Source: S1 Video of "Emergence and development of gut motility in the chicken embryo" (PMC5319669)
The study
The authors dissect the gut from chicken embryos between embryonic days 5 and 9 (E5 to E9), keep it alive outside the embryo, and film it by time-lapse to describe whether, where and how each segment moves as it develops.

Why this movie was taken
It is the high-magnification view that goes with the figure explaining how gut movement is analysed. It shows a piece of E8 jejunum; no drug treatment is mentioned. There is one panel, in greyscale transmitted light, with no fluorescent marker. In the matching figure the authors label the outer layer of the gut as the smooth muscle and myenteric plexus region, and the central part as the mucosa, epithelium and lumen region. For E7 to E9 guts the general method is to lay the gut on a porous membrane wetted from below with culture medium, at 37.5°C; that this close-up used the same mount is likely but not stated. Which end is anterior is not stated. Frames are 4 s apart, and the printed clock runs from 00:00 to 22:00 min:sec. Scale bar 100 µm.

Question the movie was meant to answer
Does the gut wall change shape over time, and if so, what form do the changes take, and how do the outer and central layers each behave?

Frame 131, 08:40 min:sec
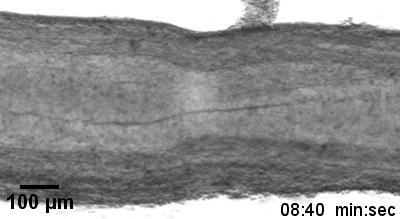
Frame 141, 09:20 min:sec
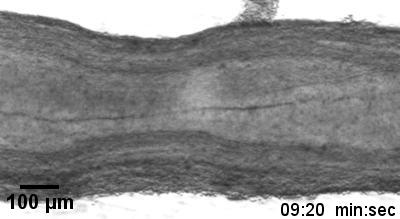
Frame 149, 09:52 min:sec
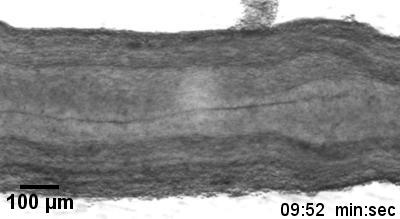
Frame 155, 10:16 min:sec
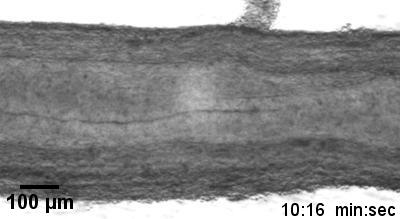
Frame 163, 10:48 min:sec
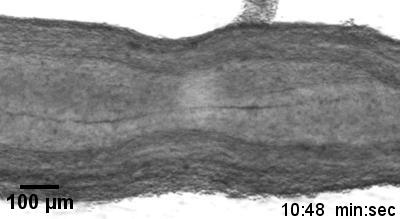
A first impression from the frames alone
New excitation behind a ring that is still travelling, a possible echo. Seen: the ring is narrow at 08:40-08:48. By 09:20-09:24 the constriction is broad and its rear border has turned back toward the tuft. By 09:52 fronts lie on both sides. The notes put the restart only about 20 s after the ring's front crossed this muscle. Slow relaxation could widen a ring but would not send a front backward. A similar event follows a departing ring near the exit end around 21:12, after about 45 s. Inference: these may be echoes, where partly recovered muscle is re-excited by neighbours still active, by late-firing cells or by stretch, rather than an independent pacemaker. An echo would let one incoming wave create a retrograde wave.

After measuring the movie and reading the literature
Gut ring restarts behind itself, sending waves backward
In a piece of embryonic chick gut, muscle that a squeezing ring had just crossed contracted again about half a minute later and sent a second squeeze backward, most likely one of the random wave starts already described in this tissue, although the film cannot show what caused it.

First, what is missing: no pacing, no calcium imaging, no view around the tube and no second E8 gut at this magnification. What happened can be measured; why cannot.

The gut of an E8 chick embryo squeezes itself in rings that travel along its length. Of eight rings or ring segments measured here, six left quiet, relaxing muscle and two were followed by a restart within 48 s. In the reader's event, muscle about 260 µm past the tuft began to reopen, then contracted again and more deeply. At x=190 the upper edge moved in 8.6 px, back to 3.4 px, then in to 13.1 px. The second contraction spread backward at about 8 µm/s, close to the 7 µm/s of the forward ring, met the next wave and both ended. This is a real restart and not slow relaxation. The gap is 24 s between closing peaks and 36 s between onsets. The 21:12 event is also real, at 45 s.

Is it an echo? If rings cause restarts, origins should crowd soon after rings. Of four origins inside the field, two came within 48 s and two came 87 and 117 s after; 36% of space-time lies within 48 s of a ring. Counting only muscle already 20 s recovered, the expectation falls to 27%, so two of four leans slightly toward an echo, on far too few events. A place within the blur of the restart nucleated again about 90 s later with no ring just ahead. In one E9 gut, 58 two-way origins became more frequent up to 80 s after the last contraction, with no early bump.

Evidence on the other side: 18 one-sided starts in that E9 gut peak at 28-36 s (8 of 18), perhaps because a fork beside a ring has a short delay by geometry. The upper wall led the first ring and the lower wall led the restart, each by one or two frames; late or skipped cells could give that, and so could a chance start on the lower side. The restart also began where least recovery time had passed, contrary to the most probable site in the published model.

The authors describe paired nucleation and annihilation, and their E9 motiligram shows forks without comment. The nearest paper opened gives a 10-60 s refractory period and random nucleation. Work on older caecum found that a forced contraction delays the next one.

I judge this one finely resolved case of a known behaviour: chance nucleation about 65%, echo about 20%.

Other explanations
1. Echo, re-excitation by neighbours still active or firing late, including re-entry around the tube: about 20%. For: the restart joins the ring with no spatial gap; it is close to the shortest local interval in the movie; the flank order reverses; S6 one-sided starts cluster at 28-36 s, 8 of 18. Against: 2 of 4 origins came 87 and 117 s after a ring; two-way origins in S6 show no early bump (n=58); 6 of 8 rings gave no restart. The depth and far side of the tube are not seen.

2. Stretch-triggered restart: about 8%. For: tapping evokes contractions in E12 caecum fragments. Against: 6 of 8 rings gave no restart, although stretch was not measured.

3. Persistent local pacemaker at x~160-170: about 5%. For: two origins there within about 90 s. Against: no other origin there in the 22 min; a forced contraction delays the local rhythm in E12 caecum.

4. Prolonged contraction, slow relaxation, whole-gut lift or tracking artefact as the whole account: about 1%. The upper wall reopens then closes again, both walls close, and a front travels about 300 µm or more. Beyond the origin, toward the exit side (x<130), the two contractions merge, and prolonged contraction cannot be excluded there.

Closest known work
Nearest: PMC9465477 (Chevalier 2022 commentary), opened, a check. Same: chick gut muscle nucleates two opposite waves at random, colliding waves annihilate, refractory period 10-60 s, E8 origins randomly placed. Differs: a simulation; no origin in the wake of a passing ring is shown or timed. What is left as new: one high-magnification E8 event timed at 24-36 s after the ring, with a flank order measured at one or two frames.

PMC5319669 (source), opened. Same: nucleation and annihilation; forks visible in Fig 1b. Differs: delay since the last contraction not measured.

PMC8874353 (Shikaya 2022), passages read, a check. Same: bidirectional waves dominate E8-E12, origins random then confined. Differs: no wake restart in the passages read.

PMC11903454 (Kawamura 2025), passages read, checks. Differs: E12 caecum; an induced contraction delays the next spontaneous one (τ = T + 30.75 s), which makes an early restart less expected.

PMC11458798 (mouse calcium waves), passages read, a check. Same: random origins, quick circumferential then slower longitudinal spread. Differs: no echo in the passages read.

PMC5775268 (review of models of gut slow-wave abnormalities), not opened, listing seen; it may discuss echo-like events.

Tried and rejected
Prolonged contraction: rejected to the tuft side of the origin by partial reopening, renewed closing and a travelling front; not excluded at x<130, where the two contractions merge. Whole-gut lift: rejected because both walls close. Collision with an incoming wave as the cause: that wave is met at x~325 about thirteen frames later. A brief second inward push near x=0-50 at f46-50 was left out, because it is at the field edge and the printed label covers the lower wall there; it could be a third restart. S5 kymographs could not resolve forks. Searches for echo or reflected waves in gut, ureter and uterus returned no matching title or opening; this is an absence in a limited search. S6 one-sided starts may include linking breaks where ridges merge. S6 space-time points are not independent, so the rates carry no p values.

